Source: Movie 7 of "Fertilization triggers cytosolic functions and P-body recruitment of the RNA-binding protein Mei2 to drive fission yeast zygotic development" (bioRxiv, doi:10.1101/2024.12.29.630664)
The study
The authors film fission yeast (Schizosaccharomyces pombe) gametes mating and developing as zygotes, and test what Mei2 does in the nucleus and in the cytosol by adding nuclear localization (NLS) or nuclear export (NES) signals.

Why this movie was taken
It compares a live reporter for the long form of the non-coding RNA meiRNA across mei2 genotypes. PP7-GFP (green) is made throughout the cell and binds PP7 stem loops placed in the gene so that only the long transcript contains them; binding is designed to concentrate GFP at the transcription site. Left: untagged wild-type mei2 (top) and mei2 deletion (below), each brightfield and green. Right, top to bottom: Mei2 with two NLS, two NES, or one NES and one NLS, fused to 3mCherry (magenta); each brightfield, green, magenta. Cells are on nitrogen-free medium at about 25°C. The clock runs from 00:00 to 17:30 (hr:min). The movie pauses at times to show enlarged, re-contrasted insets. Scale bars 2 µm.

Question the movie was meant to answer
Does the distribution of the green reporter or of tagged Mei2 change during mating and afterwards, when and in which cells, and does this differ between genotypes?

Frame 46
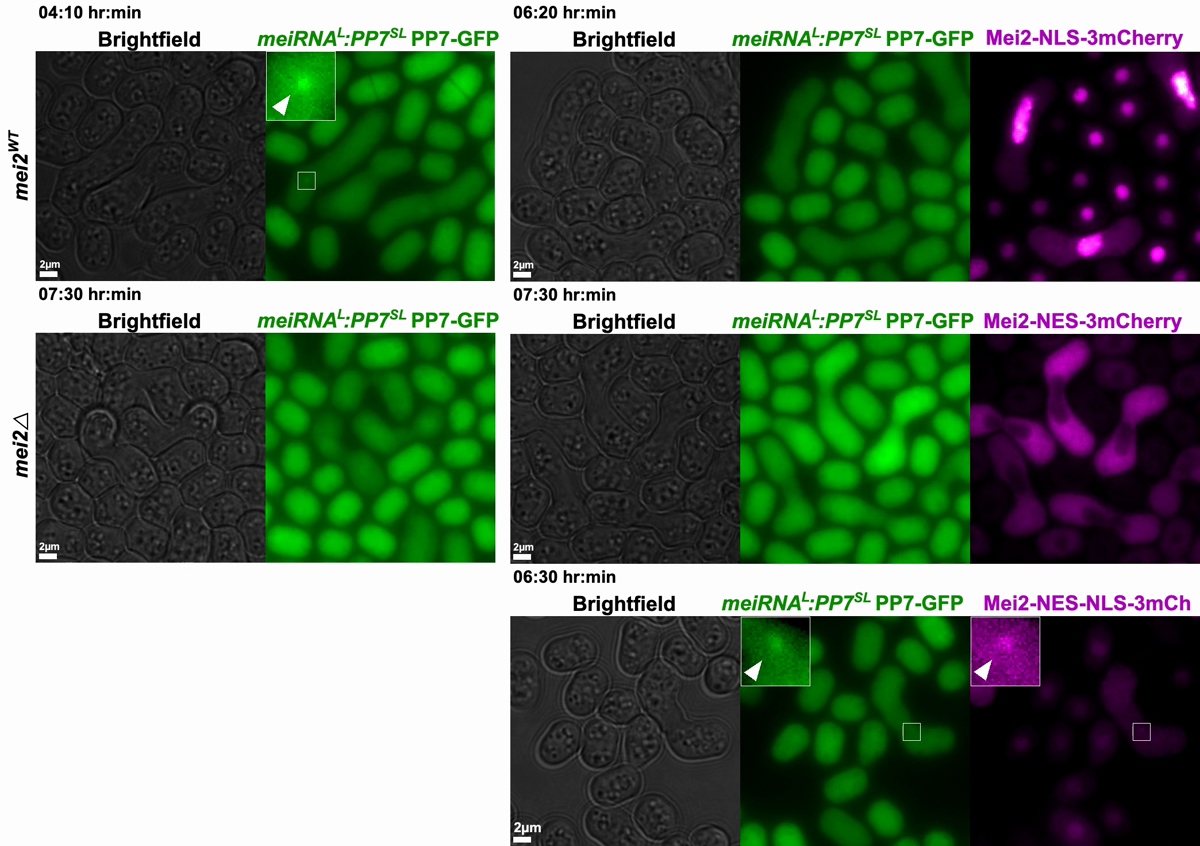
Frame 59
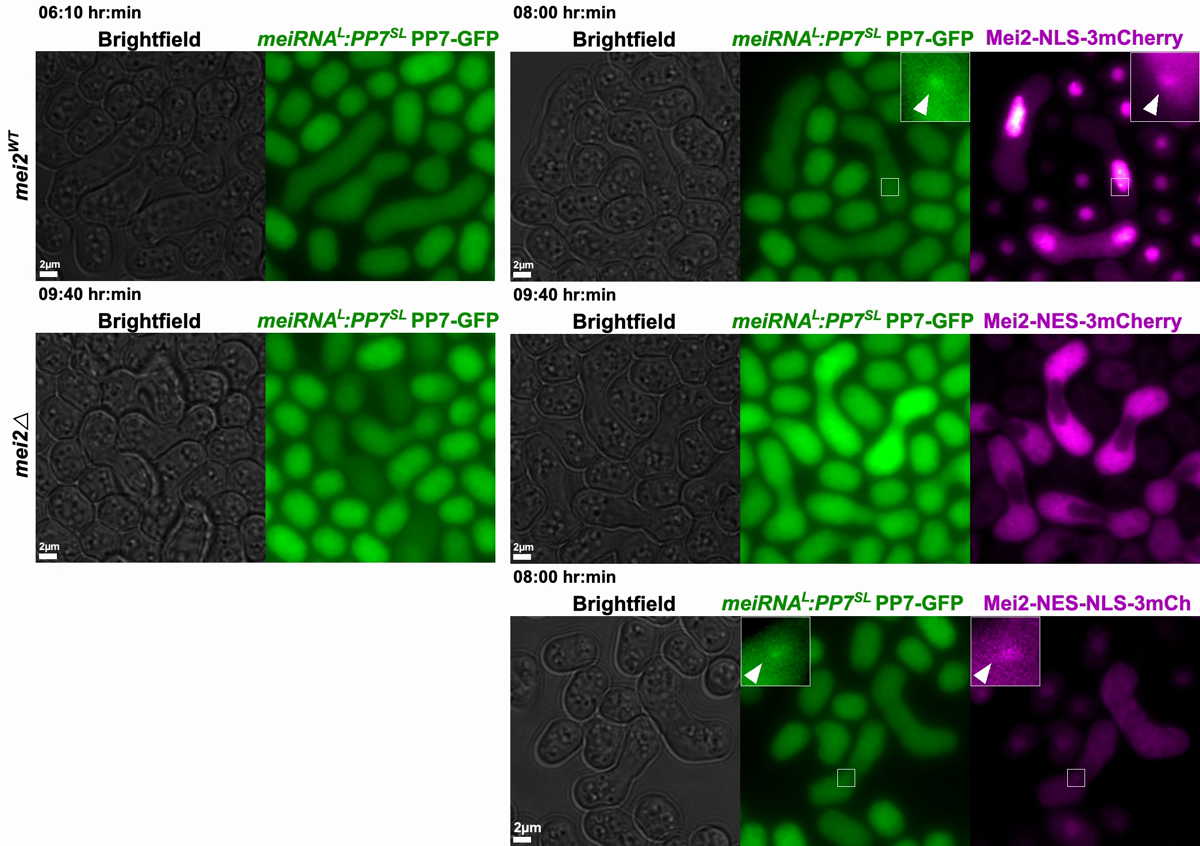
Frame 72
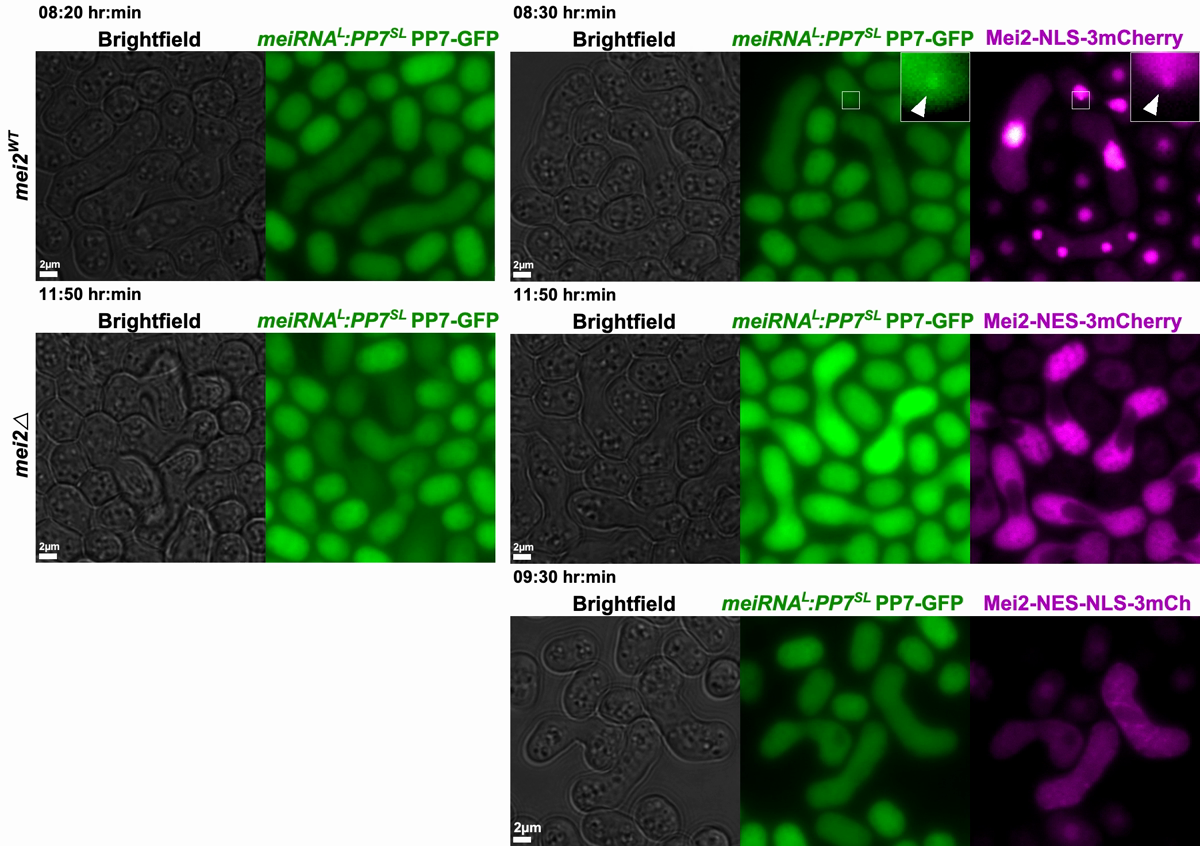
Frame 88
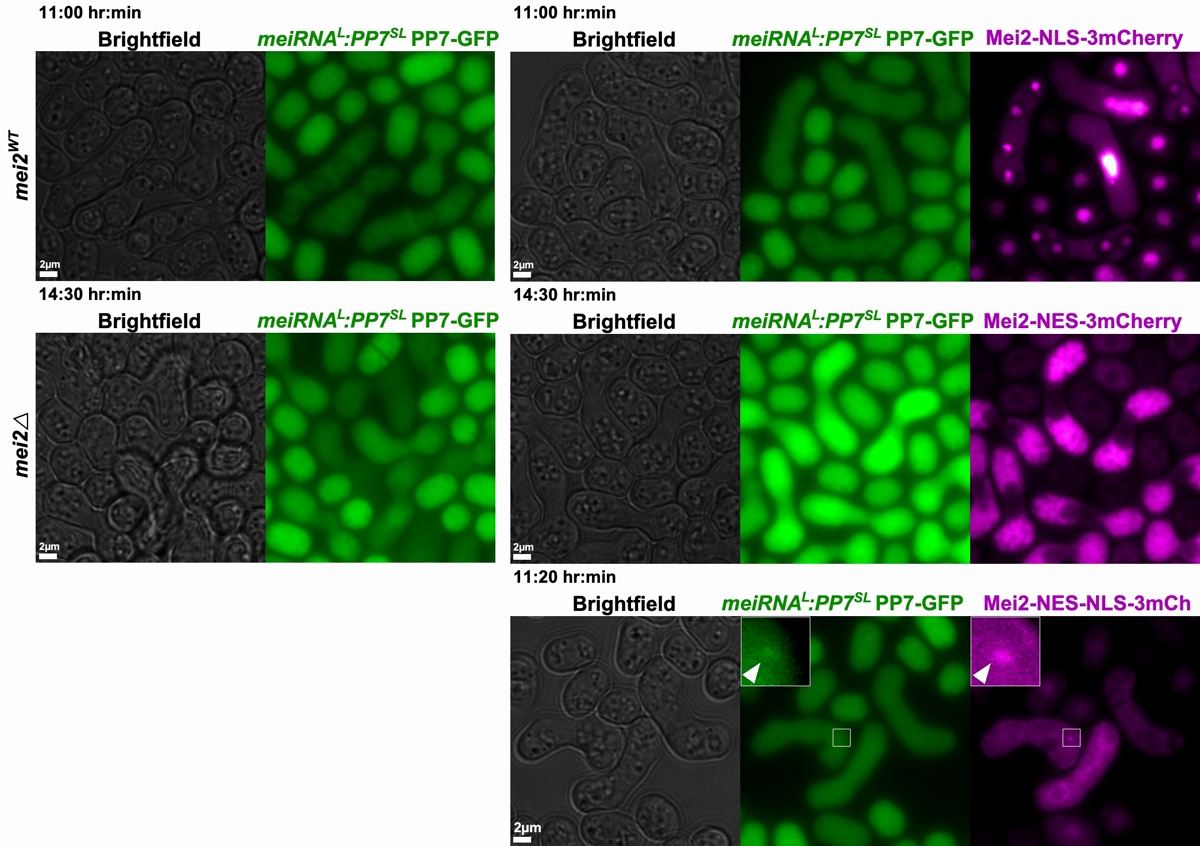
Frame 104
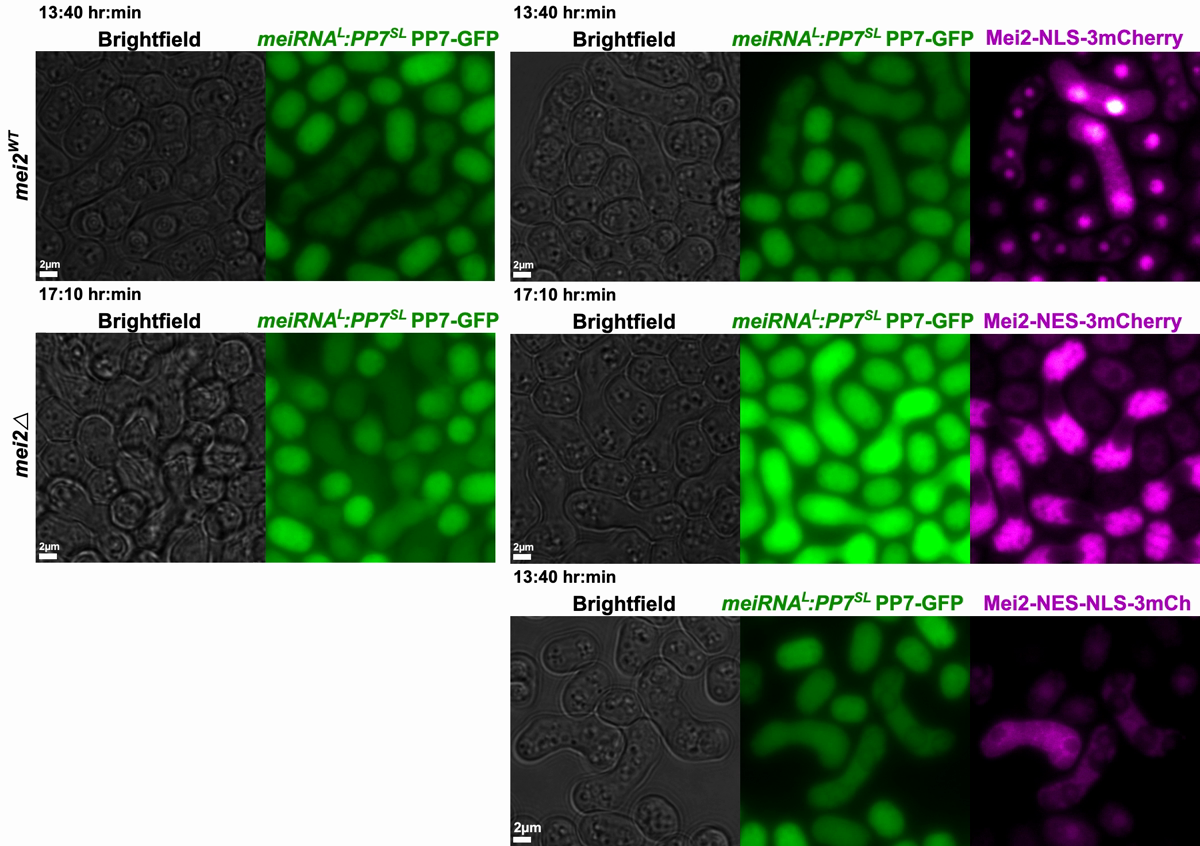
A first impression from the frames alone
Mei2-NES-NLS reverses its nuclear-cytosolic balance twice: nuclear in gametes, excluded from the zygote nucleus in prophase, then back in the nuclei between the two meiotic divisions. Seen: weak, mainly nuclear signal in gametes. After fusion the signal fills the zygote and a dark oval (probably the merged nucleus) appears from about 08:50. Two dark nuclei are present at 09:40, they are brighter than the cytosol by 10:20, and four spots follow by 10:40. The second zygote brightens at its ends at 12:10 and shows four spots at 12:20. The same protein with the same signals changes sides, so the zygote must change its transport, its Mei2 anchoring or the nuclear envelope. Established: fission yeast nuclei partly lose their nuclear-cytoplasmic barrier around anaphase II, but simple leakage would equalise the two compartments rather than make nuclei brighter. Inference: export is favoured by a zygotic signal in prophase and is switched off, or nuclear retention is switched on, after meiosis I.

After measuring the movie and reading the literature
Mei2-NES-NLS enters nuclei briefly in meiosis II
In all five fission yeast zygotes followed through meiosis II, a tagged Mei2 protein that had been kept out of the nucleus filled it and was briefly concentrated in the four new nuclei, at the time the nuclear barrier is known to open; why it becomes concentrated there is untested.

The mechanism cannot be tested in these movies: there is no inert NES-NLS-3mCherry, no RanGAP or export marker, no mutant lacking the barrier opening, and only one image per 10 minutes. What can be tested is whether, when and where Mei2-NES-NLS changes sides.

It does, in 5 of 5 zygotes followed through meiosis II: three in Movie 7, by eye, and two in Movie 6, measured. In gametes the protein is mildly nuclear (median nucleus/ring 1.3-1.7). After fusion it fills the cytosol and the merged nucleus turns dark. Nuclei are dark again after meiosis I. They then fill, four bright nuclei show for about 20-40 minutes, and these dim. PP7-GFP is nearly flat at the same places, so thickness and focus are poor explanations.

In Movie 6 nuclear Pcn1 dates the flip. In both measured zygotes exclusion ends in the frame in which Pcn1 spills into the cytosol. Disc/ring goes from about 0.9 with two nuclei, through 1.05 and 1.13 at the leak, to 1.61 and 1.56 as Pcn1 returns to four nuclei. This matches virtual nuclear envelope breakdown, a known feature of anaphase II (PMC4735346). The switch is thus part of meiosis II, not of the gap between divisions. The link is a coincidence in time.

Leakage explains entry but not overshoot. Cytosolic signal falls from 164 to 93 in about 40 minutes, and nuclear mean falls as well after the leak. Faster cytosolic loss may therefore account for much of it; import recovering before export is the other candidate.

Several measurements weaken the simple story. The ratio rises briefly to parity at meiosis I also (0.99, 0.98 at frame 53). The final return to exclusion is seen by the whole-cell ratio (0.8) but not by disc/ring (1.2). Mei2-sfGFP (3 zygotes) stays near 1.04-1.12 at four nuclei and Mei2-NLS-sfGFP (2 zygotes) near 1.0, which speaks against a general Mei2 signal; those ratios lack background subtraction, and a one-frame whole-mask rise in Movie 2 remains ambiguous. Bright four-nucleus signal occurs only in the 3mCherry fusions examined, so stable fragments remain possible.

The paper shows the excluded state at 300 min (Fig. 3H) and total fluorescence (Fig. S3G), not the return that I could find. What is left as new is narrow: one artificial allele, five zygotes, a brief nuclear overshoot after a known barrier opening.

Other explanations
1. Selective loss of the cytosolic pool makes nuclei look bright (about 45% as main cause of the overshoot). For: cytosol falls from 164 to 93 in about 40 min, nuclear mean falls too; proteasomal Rpn11 leaves nuclei at vNEBD (PMC7712896). Against: it cannot cause entry, since exclusion ends (A 58) while cytosol is still about maximal.
2. Stable NLS-3mCherry fragments (about 20%). For: bright four-nucleus signal seen only in the two 3mCherry alleles examined, not the two sfGFP ones. Against: nuclear signal soon falls. Not testable here.
3. Mei2-specific retention or export shut-off independent of vNEBD (about 15%). For: gives overshoot directly. Against: same-frame Pcn1 leak; no bright nuclei with Mei2-sfGFP or Mei2-NLS-sfGFP, though those ratios lack background subtraction, and in Movie 2 a whole-mask ratio does rise for one frame at the BFP leak (X 1.34, Z 1.32; mCherry 0.92, 1.14), where the marker is diffuse and thickness confounds.
4. Spots outside nuclei, or a focus or thickness artefact (<5%). Against: coincide with Pcn1 nuclei; PP7-GFP nearly flat.
5. For the first reversal: Mei3-dependent export after fertilisation, which the paper shows for Mei2-NLS-sfGFP (about 80% that it applies here; not tested for this allele).

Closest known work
Nearest: PMC4735346 (opened), a review of vNEBD. Same: nuclear and cytosolic proteins mix in anaphase II through RanGAP entry, transport maintained in meiosis I. Left as new: a cargo with both NES and NLS that overshoots into the four nuclei after mixing; I saw no such case in the passages read. PMC7712896 (opened): Rpn11 leaves the nucleus in anaphase II and returns to the daughter nuclear periphery; same timing, but a nuclear protein leaving. PMC4109790 (Spo5 nuclear export) and PMC4077057 (Mei2 dot): search openings only, not opened.

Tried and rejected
Movie 2 whole-mask ratios were set aside because masks spread into neighbours as zygotes dimmed; but the one-frame rises at the BFP leak (X frame 37, Z frame 33) occurred before most of that spread and are reported under rivals. Disc/ring in Movies 2 and 3 has no background subtraction, unlike Movie 6, which lowers its contrast; the same measure gives 1.4-2.0 for BFP nuclei, so strong enrichment would show. Disc/ring and whole-cell measures disagree in late spores (1.2 against 0.8). Absolute Movie 7 peaks not used: boxes include neighbours and rims. Movie 3 peaks before four nuclei are visible are noise. Mei2-NLS-3mCherry saturates (255), so its ratios are lower bounds.

